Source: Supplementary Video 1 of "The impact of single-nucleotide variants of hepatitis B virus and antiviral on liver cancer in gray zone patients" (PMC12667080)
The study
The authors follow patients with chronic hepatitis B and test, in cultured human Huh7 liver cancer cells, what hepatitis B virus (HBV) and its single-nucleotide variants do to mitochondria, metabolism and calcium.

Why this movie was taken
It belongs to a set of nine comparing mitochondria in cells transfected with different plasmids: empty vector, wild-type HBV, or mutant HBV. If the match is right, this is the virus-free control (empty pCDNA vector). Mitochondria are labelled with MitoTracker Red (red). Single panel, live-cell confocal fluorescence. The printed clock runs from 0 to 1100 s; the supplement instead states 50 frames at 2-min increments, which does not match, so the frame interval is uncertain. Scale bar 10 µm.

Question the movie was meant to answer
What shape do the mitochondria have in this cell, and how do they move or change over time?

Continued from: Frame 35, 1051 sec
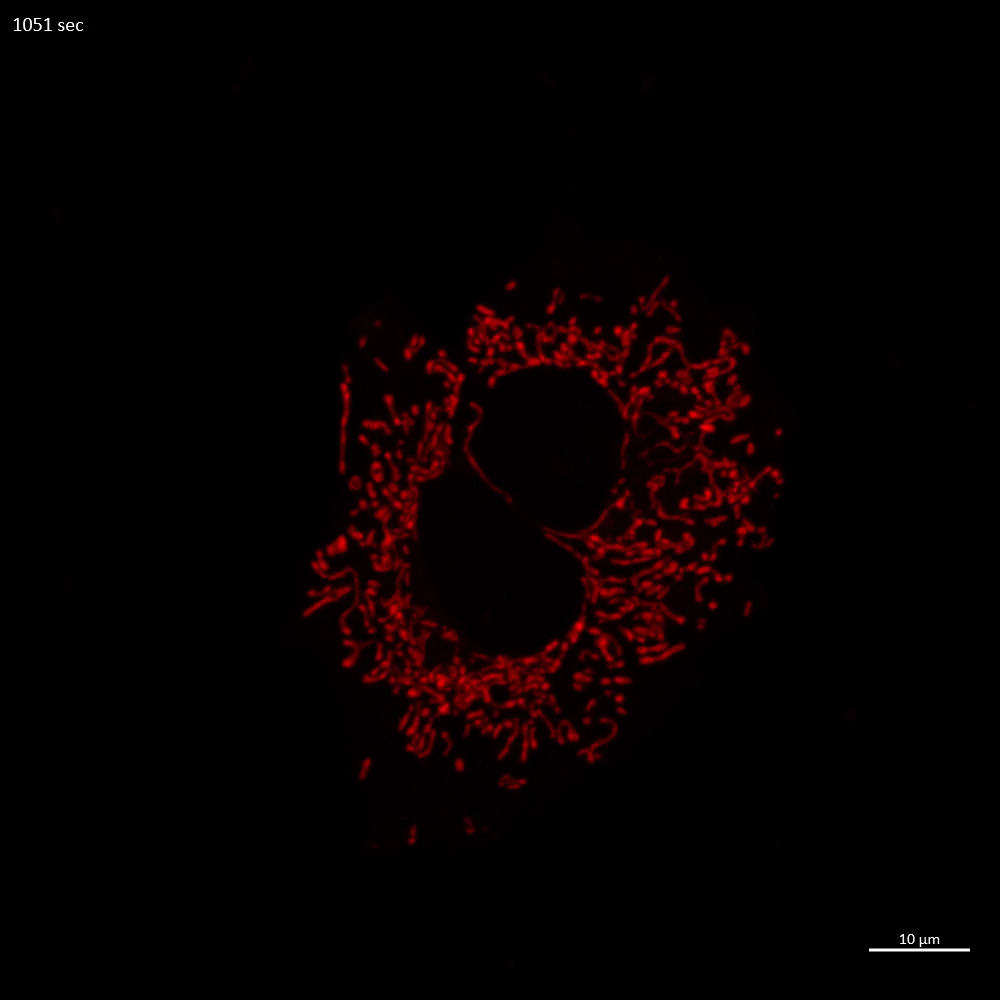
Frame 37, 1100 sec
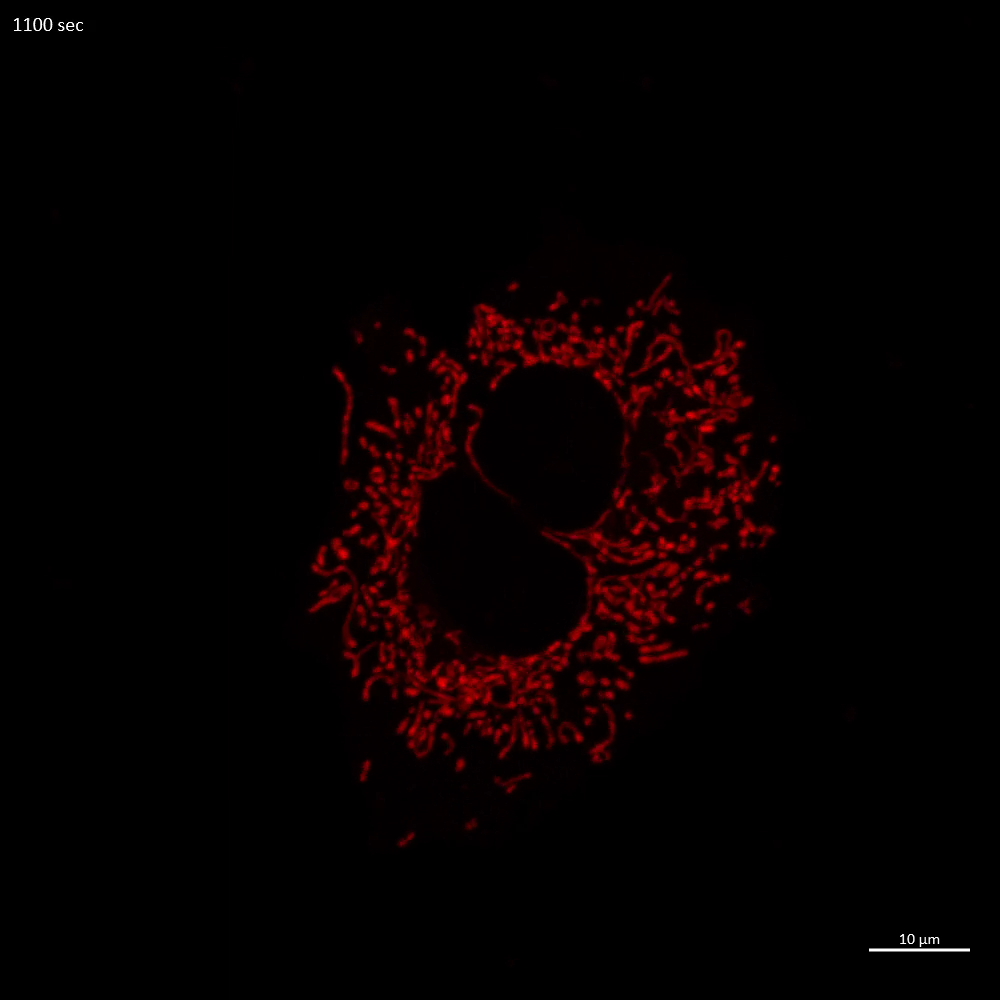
The cell keeps its marginal mitochondrion in one piece as it bends: the roughly 10 µm tubule curves outward at its tip, and its opposite end draws along by about 1 µm while the shaft stays in place. The beads and narrow points seen along its outer part at 1051 s have smoothed out, so the signal now runs without a break from end to end. That favours one continuous organelle, probably made by fusion, over the aligned separate rods I left open, though a matrix-mixing assay would be needed to prove it. Beside the lower nucleus, short pieces give way to a radial tubule about 8 µm long, by joining or entry into focus. Near the lower pole, a crumpled outlier unfolds into a thin, forked form about 3 µm long, a change of shape that needs no fusion.

The tubule in the cleft still ends short of its former stem. On the opposite face of the upper nucleus, a faint stretch now spans the gap between the strand and the mantle tubule, so the two may at last be meeting.

Over 1100 s, this cell remodels individual mitochondria through bending, probable transport, and probable fusion and fission, yet retains its perinuclear mantle and mixed short and long forms. Only comparison with the viral plasmids can show whether HBV shifts that balance.

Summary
This probably binucleate Huh7 cell keeps many separate, energized mitochondria in a mantle around its nuclei and reshapes them individually. MitoTracker loading needs a membrane voltage, and from 0 to 1100 s the dye stays in mitochondria with less than 10% loss of signal, giving no sign of mass depolarization, though retained dye can miss smaller voltage changes. The clearest sequence is in the cleft between the nuclei: a tubule advances to 250 s, a piece of it separates by 300 s, and that piece meets the tail of a lollipop-shaped mitochondrion at 500–600 s and stays joined to 1100 s, while the gap to its old stem persists. This looks like fission followed by fusion with a new partner. At the lower pole, a radial tubule constricts from 100 s and breaks by 250–300 s; its outer rod stays separate and ends about 5 µm farther out. Between 951 and 1000 s, a marginal tubule lengthens from about 5.5 to 9.5 µm as the gap to a neighbouring rod closes. Microtubule motors, fusion and fission proteins and ER contacts probably drive these changes, but none is labelled. The whole field drifts about 3 µm over the movie, roughly 0.5 µm per interval, so shifts of 1 µm or less are weak evidence of transport; the 2.5–3 µm moves of outlying mitochondria remain after allowing for it.

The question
The movie answers the question partly. The mitochondria are mostly rods and ovals of 1–3 µm, mixed with bent or branched tubules, some near 10 µm, and a few loops. This mixture persists: the number of connected mitochondrial segments longer than 5 µm stays between 28 and 39 with no trend, so the cell neither fragments nor elongates overall. Curling and uncurling are clear (300, 600 and 901 s), as are one lasting break at the lower pole (300 s) and the assembly of a long marginal mitochondrion (1000 and 1100 s). Fission and fusion are probable in these cases but not proven, because thin tubules cross the optical section and sampling is about every 50 s. In other work, untransfected Huh7 mitochondria looked tubular and fragmented under HBV (PMC3855539), so the many short rods here show that short forms alone cannot identify an HBV effect. One cell of inferred plasmid identity cannot show any effect of HBV.

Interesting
First, thin mitochondria follow the nuclear surface, in the cleft and on the upper nucleus's opposite face (901 and 1100 s). They might be tethered to the nuclear envelope or merely squeezed beside it. I am confident of the position but not of tethering. Three-dimensional imaging with an envelope marker, then electron microscopy, would test contact.

Second, the cleft sequence suggests that a mitochondrion can hand a piece of itself to another across several micrometres. In HeLa cells, fission followed by fusion was the commonest of the sequential patterns counted (PMC3359327). I am fairly confident of the new, lasting connection, less so that the matrices mixed. Photoactivating matrix GFP in one partner would test it.

Third, loops behave in two ways. One mitochondrion held a loop for about ten minutes, then opened between 600 and 700 s without obvious fragmentation, while a ring just over 1 µm across at the mantle's outer edge appeared by 405 s and could be followed, still ring-like, to 1100 s. The first may be reversible bending and the second a sealed donut, possibly a stress response to light. Varying the light dose, with electron microscopy of the rings, would test this.

Fourth, two nuclei share one mantle. Failed cytokinesis could produce this, and extra genome content might alter mitochondrial amount or layout. Binucleation is likely, its cause unknown. A membrane marker, DNA quantification and comparison with mononucleate cells would test whether nuclear number confounds plasmid comparisons.

